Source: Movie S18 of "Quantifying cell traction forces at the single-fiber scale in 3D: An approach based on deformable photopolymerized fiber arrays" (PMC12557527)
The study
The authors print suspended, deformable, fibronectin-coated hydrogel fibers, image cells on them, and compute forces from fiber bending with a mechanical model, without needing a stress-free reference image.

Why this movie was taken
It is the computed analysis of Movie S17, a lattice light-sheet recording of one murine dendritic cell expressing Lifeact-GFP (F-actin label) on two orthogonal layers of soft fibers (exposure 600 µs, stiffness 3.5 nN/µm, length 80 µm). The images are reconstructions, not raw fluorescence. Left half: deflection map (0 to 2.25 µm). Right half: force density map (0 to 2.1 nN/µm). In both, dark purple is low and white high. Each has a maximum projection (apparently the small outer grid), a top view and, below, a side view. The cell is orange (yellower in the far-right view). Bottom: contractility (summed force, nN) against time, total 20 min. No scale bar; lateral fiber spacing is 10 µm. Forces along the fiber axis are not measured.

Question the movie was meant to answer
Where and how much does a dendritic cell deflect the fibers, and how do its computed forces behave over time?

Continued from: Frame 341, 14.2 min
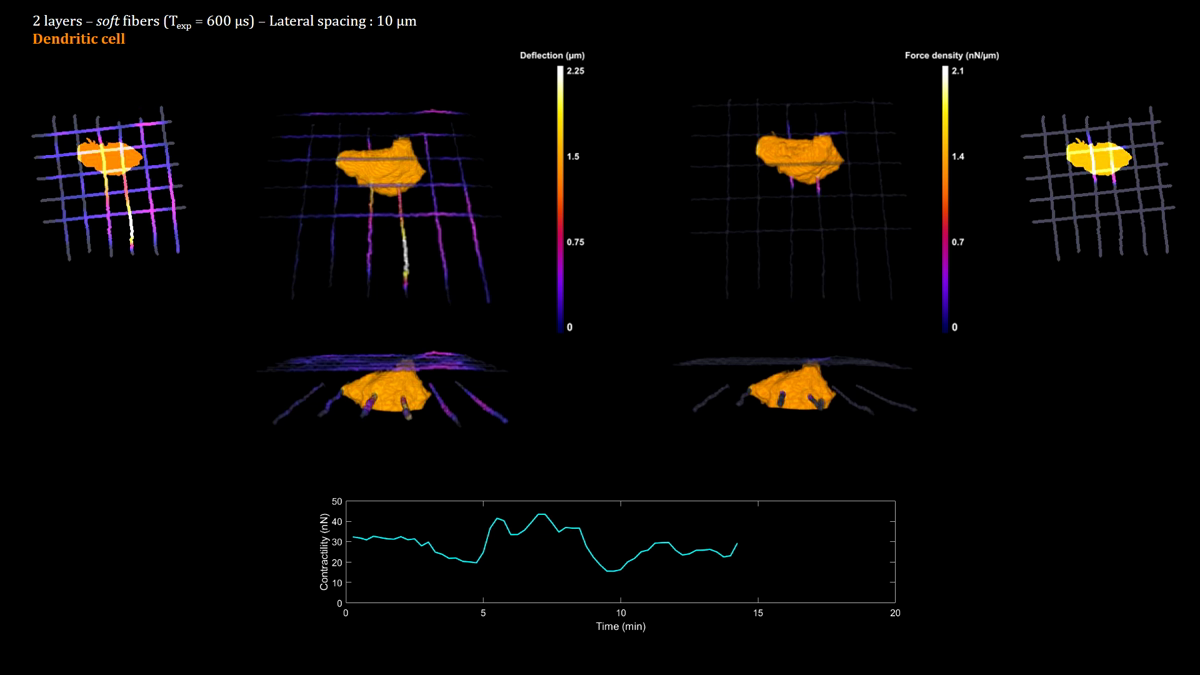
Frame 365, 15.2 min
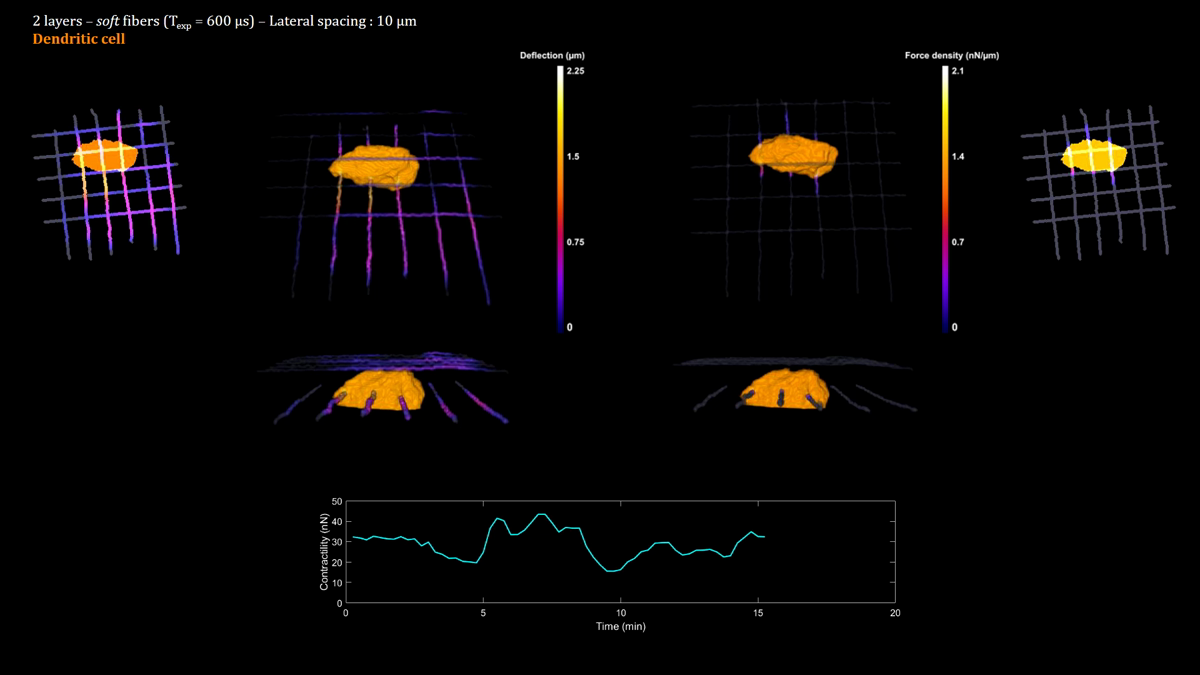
The cell gains a new hold and now pulls across three lower fibers. The lobe's tip takes in the next lower fiber by 14.5 min, and that fiber bends progressively more beside the cell, with force density appearing there from about 14.7 min; in the raw recording it bends toward the cell by up to about 0.9 µm. Contractility climbs from 29 to about 35 nN, then eases to 32–33 nN. This strengthens the idea that reaching adds force when it gains a fiber, and makes contraction on the old holds alone less likely. Probably new integrin adhesions couple the lobe's actin to myosin tension.

Once the lobe is anchored, the cell lets go of the upper layer. Force density on the upper fiber at the corner is gone by 14.7 min, the beak there shrinks away by 15.2 min, and the smooth dome left behind lies wholly below the upper fibers in the side view. Its loss barely lowers the total, so that hold probably carried little of the measured load by then, and the cell is now supported by the lower layer alone. The central lower fiber's deflection falls sharply while contractility stays level; load may be shifting to the other two fibers, but its unreliable trace could also explain this.

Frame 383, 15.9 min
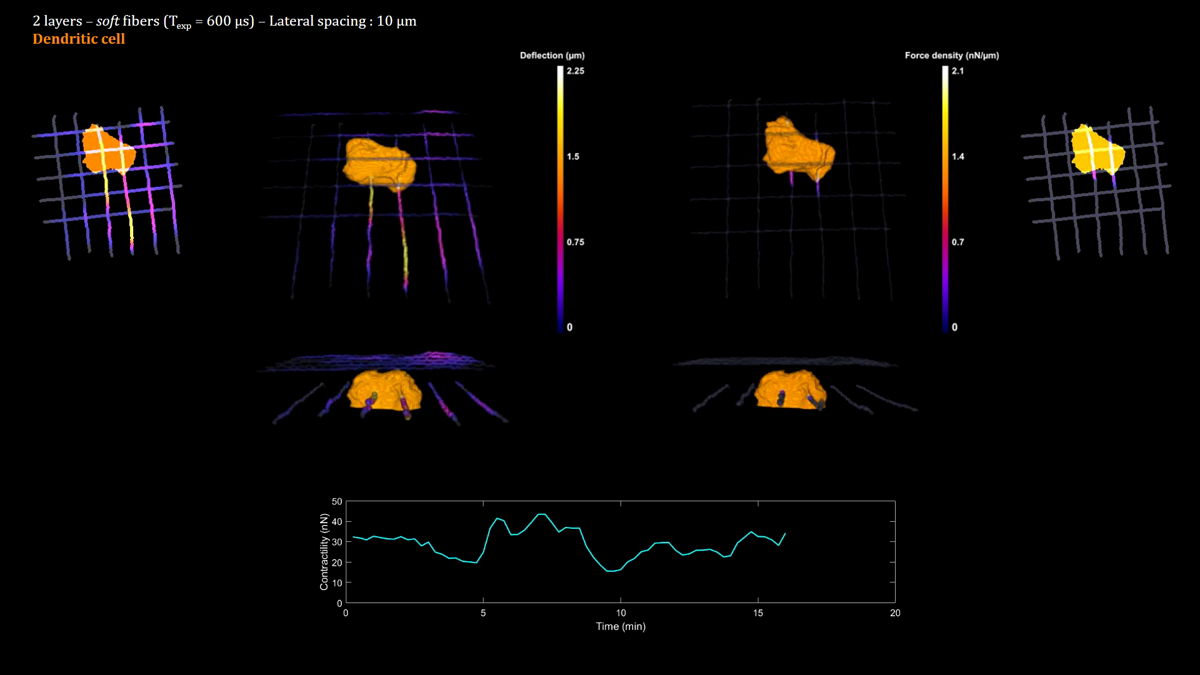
The cell abandons the hold it had just gained and turns its reach along the lower fibers instead. The newest lower fiber eases by 15.4 min, while the flank still covers it, loads again near 15.7 min, and is relaxed by 15.9 min, when the flank has drawn in and the side view shows only two fibers entering the base. The raw recording agrees: its bend eases from about 0.9 to 0.56 µm, holds, then vanishes in one 15 s step. So tension fell only in part before the contact was lost, and the rest went with the flank, probably as adhesions slipped or local contraction weakened.

As that flank retracts, its corner grows from a small bump at 15.4 min into a broad lobe that passes beneath the next upper-layer fiber. Actin-driven protrusion is probably being redirected, but no clear force density marks a grip at its tip.

Contractility dips from 32–33 to about 28 nN, then rebounds to 34 nN with one fewer lower fiber. The middle of the three fibers bends more and force density strengthens where both remaining fibers leave the cell, so they probably took up the load. The number of fibers held does not set force alone. The central fiber's near-maximal jump at 15.4 min brings no force rise, so it remains untrustworthy.

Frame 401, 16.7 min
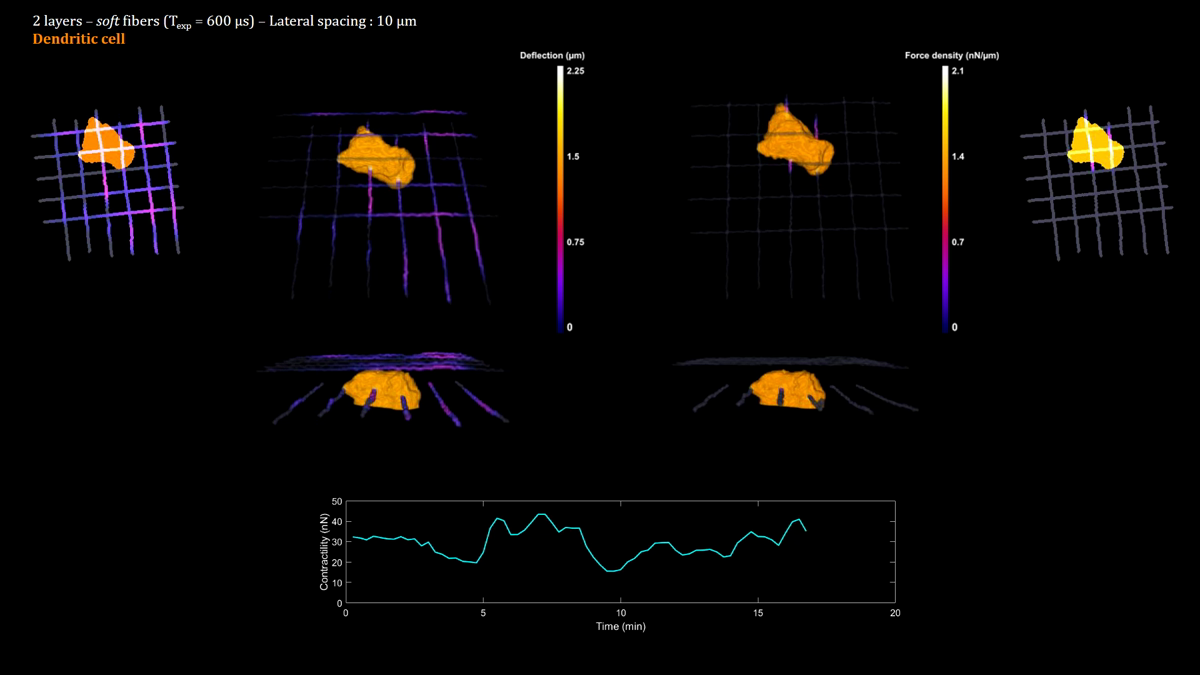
The cell presses its flank and a sharpening corner lobe outward again as computed force peaks, but the pull behind that peak is uncertain. At 16.2–16.5 min the lower fiber it had just abandoned, beside the flank opposite the old protrusion, reads near-maximal deflection with bright force density, and contractility rises from 34 to about 41 nN. By 16.7 min this reading is gone and contractility has slipped to 35 nN, although the flank has widened toward the fiber. The reading fades away along the fiber on one side, but on the other it stays near maximal to the anchored end, which a pull from the cell could not bend. The traced fiber curves upward in the side view, and the raw recording shows no sideways bend until a tug of only about 0.25 µm near 16.7 min. So the cell may have pulled the fiber upward, or the trace may be wrong; a brief hard grip is unproven.

Meanwhile the corner lobe sharpens along the next fiber in, and weak force density appears just beyond its tip by 16.7 min, the first hint that this reach is taking hold. Contractility stays high as most deflection collapses, so the remaining pull cannot be ranked from fiber bends.

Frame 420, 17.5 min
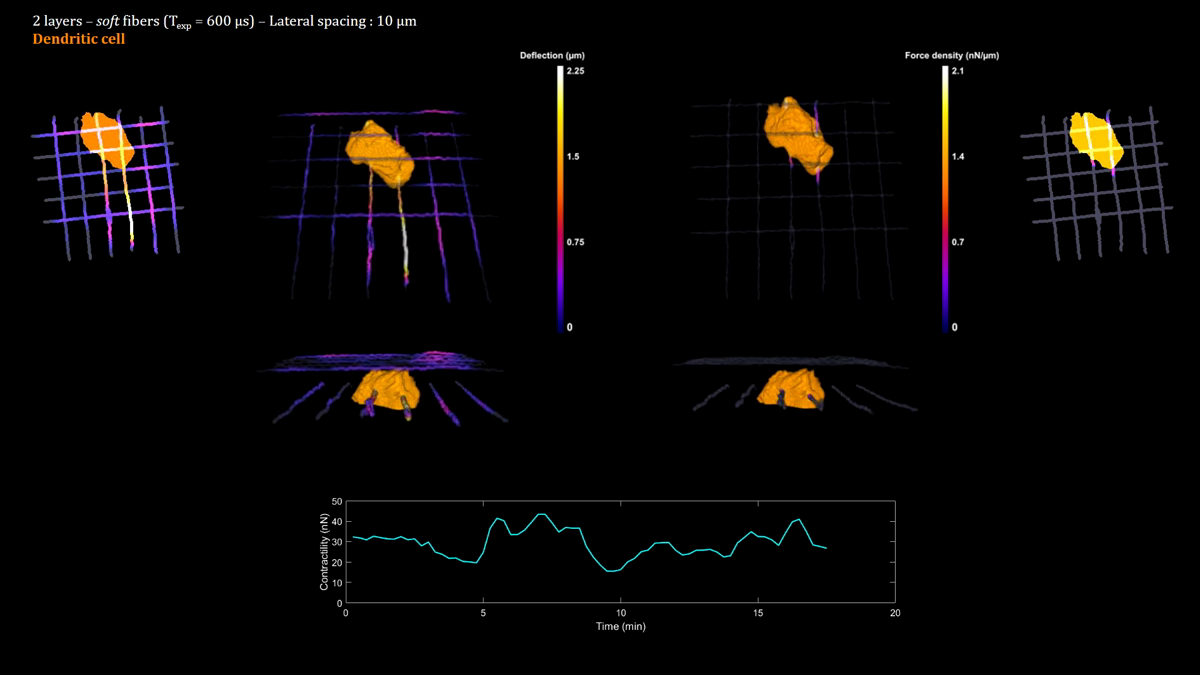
The cell gives back the force of the latest peak and gathers itself onto the two lower fibers it still holds. Contractility drops from 35 to about 28 nN by 17.1 min, then nearly levels at 27 nN, well above the earlier 15 nN trough. The flank that had widened toward the abandoned fiber rounds off and draws in, the body lengthens along the lower fibers, and two fibers still enter a narrower base. Probably the flank had little lasting adhesion there, and cortical tension pulled in the unanchored edge; part of the force drop may only be the doubtful reading on that fiber disappearing.

The corner lobe blunts to a small knob and the weak force density beyond its tip disappears, so the grip I hinted at did not last. Force density instead strengthens where both held fibers leave the rounded end, as if they carry the remaining tension.

Both fibers also read far more bent while contractility flattens, so the size of that bend is doubtful. The abandoned fiber's near-maximal reading returns at 17.2 min without force density or contact and is probably a tracing error, which makes the similar reading at the peak more suspect.

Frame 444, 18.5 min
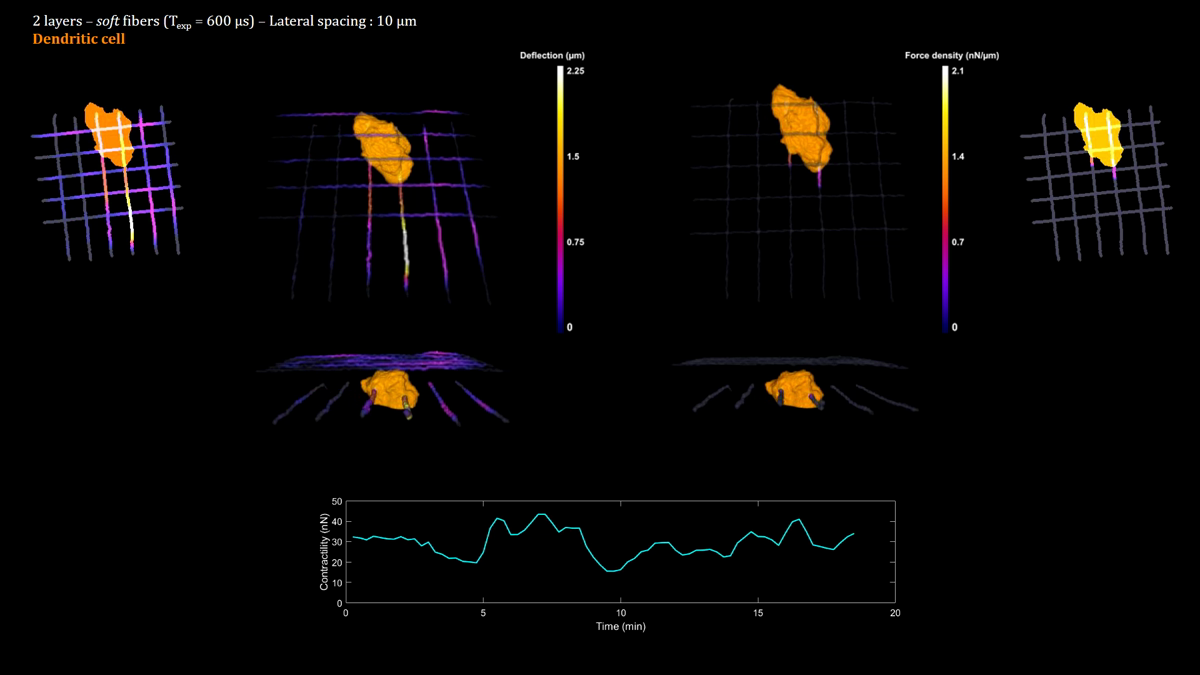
The cell tightens again on the two lower fibers it already holds, without gaining a third. One flank briefly reaches into the gap toward an unheld lower fiber at 17.8 min, flaring the base in the side view. It withdraws by 18.2 min, leaving no force density there, so this was probably an actin-driven probe that failed to adhere.

Contractility touches about 26 nN during the probe, then climbs steadily to about 34 nN as the body narrows and its end opposite the rounded end lengthens beneath and past the outermost upper fiber. As force reaches its top at 18.5 min, the same flank is already starting to point outward again, so reaching and high force can coincide. The rounded end stays put, with force density persisting where both held fibers leave it. Rising force in a narrowing cell supports stronger myosin pull through existing holds and further weakens the link between span and force; the upper layer is unlikely to contribute, since the cell lies below it and its fibers show no clear force density.

Deflection of the held fibers barely follows the rise. An outer fiber the cell does not touch reads deflected at 18.3 min, probably a tracing error.

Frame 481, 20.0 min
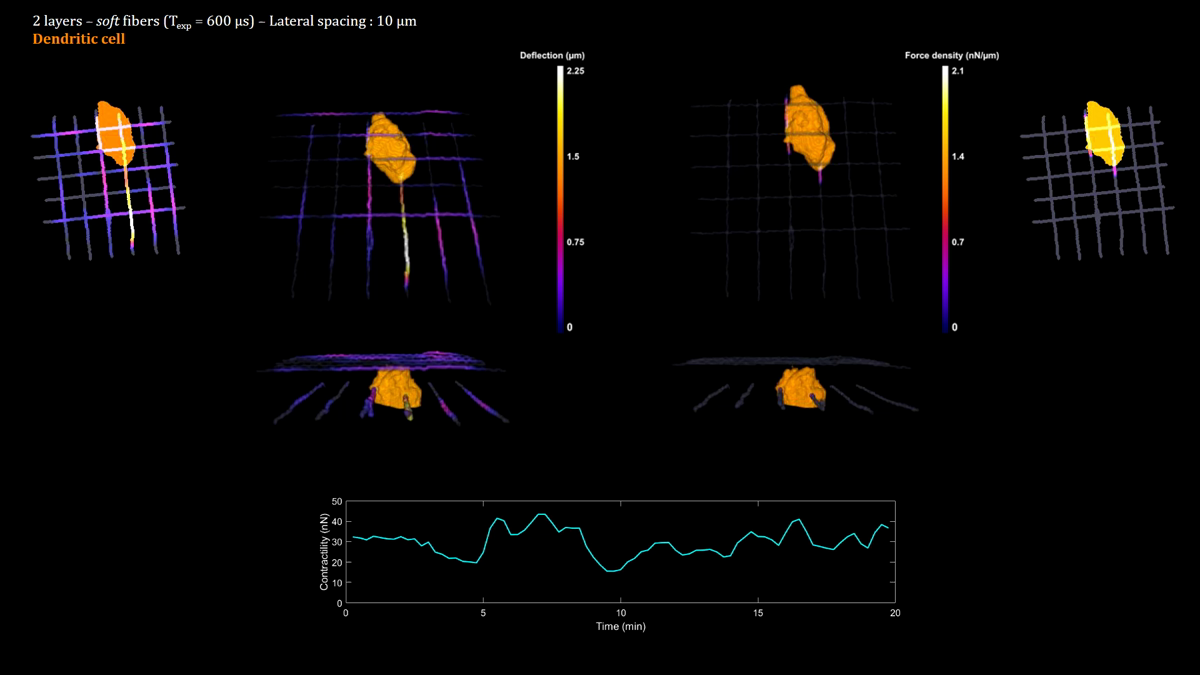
The cell repeats its probe-then-pull sequence and ends the recording contracted on the same two lower fibers. The flank pointing toward an unheld lower fiber extends further, and the end opposite the rounded end broadens, then breaks into small processes around a notch; contractility drops from 34 to about 27 nN by 19.0 min while the reach is out. By 19.5 min the cell has drawn these in and become a smooth, tapered body, while contractility climbs to about 38 nN, then eases to 37 nN.

As at 17.8 min, force bottoms out with the reach extended and rises as the cell gathers in, although this reach began at the force peak. Probably actin-driven probing alternates with myosin contraction through established adhesions, though two cycles cannot prove coupling. Force density remains where one held fiber leaves the rounded end and appears beside the upper flank on the other. The unheld fiber's deflection at 18.7 min shows no clear force density, so it could be a brief touch or a tracing error.

Over 20 minutes, computed force swings between about 15 and 43 nN without the cell leaving the array, although it has let go of the upper layer.

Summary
A dendritic cell probes its surroundings with protrusions, grips fibers and contracts against them; sideways pull bends the fibers. In other work, actin polymerization drives protrusion, myosin II supplies tension and integrins couple it to fibronectin; these roles are inferred here.

The cell starts spanning both layers at 31–33 nN, unloads to 20 nN by 4.7 min as its protrusion retracts, then reaches 41 nN at 5.5 min and 43 nN near 7 min while it gains a lower fiber on the protrusion's side. Losing that hold accompanies a fall to about 15 nN (8.5–9.8 min). The cell then sinks beneath the upper fibers (10.1–10.6 min) and rebuilds to 30 nN near 11.5 min by spreading back onto a lower fiber at the opposite flank, held at the start. It gains a third lower fiber there (14.5–15.8 min) and gives up its last upper-layer hold by about 15 min. A computed peak of 41 nN at 16.5 min rests partly on a doubtful trace. From 17.1 min it relies on two lower fibers, force swinging between 26 and 38 nN.

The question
The movie answers this partly. Force location is fairly clear: force density stays within or just beside the cell, on both layers early (0.0 and 2.0 min) and only on lower fibers after about 15 min (15.9 and 20.0 min). Force over time is also clear in outline: contractility fluctuates irregularly between about 15 and 43 nN, as the complete trace at 20.0 min shows.

How much the cell deflects the fibers is less certain. The map reads up to its 2.25 µm ceiling, but the central lower fiber reads highest far from the cell (0.0 and 20.0 min) and flips there between about 0.5 and 2 µm from one time point to the next, without matching force changes. In the raw recording (Movie S17), taking fiber spacing as 10 µm, held fibers bend sideways near the cell by about 0.7–1.4 µm; that view misses vertical bending. Tracing or reference-shape errors probably inflate the largest readings. Axial pull is missing.

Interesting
1. Force bottoms out with two late reaches extended (17.8 and 19.0 min) and rises as the cell gathers in, suggesting that protrusion and contraction alternate. Confidence is low: the second reach began at a force peak (18.5 min), and earlier tips coincided with both peaks and a dip (5.5–7 min). Longer recordings with a myosin II reporter, plus myosin or Arp2/3 inhibition, could test the timing.

2. Tension fell in part before contact was lost: force dropped before force density left a flank fiber (8.5–9.0 min), and another fiber's bend eased before its flank withdrew (15.2–15.9 min). Adhesions may slip, or contraction weaken, before detachment. Confidence is moderate to low for the order, which rests on one to a few 15 s time points, and low for the cause. Faster imaging of talin or paxillin alongside myosin, with integrin blocking, would separate these.

3. The cell ends one to two fiber spacings along the lower fibers from its start, away from its early rounded end, and has changed from bridging two layers to lying wholly beneath the upper one. The upper fiber it first gripped straightens as it sinks. It may be migrating along fibers while transferring its grip downward. Confidence is high for the descent, moderate for the displacement, low for guidance. Tracking many cells on fibers with and without fibronectin would test this.

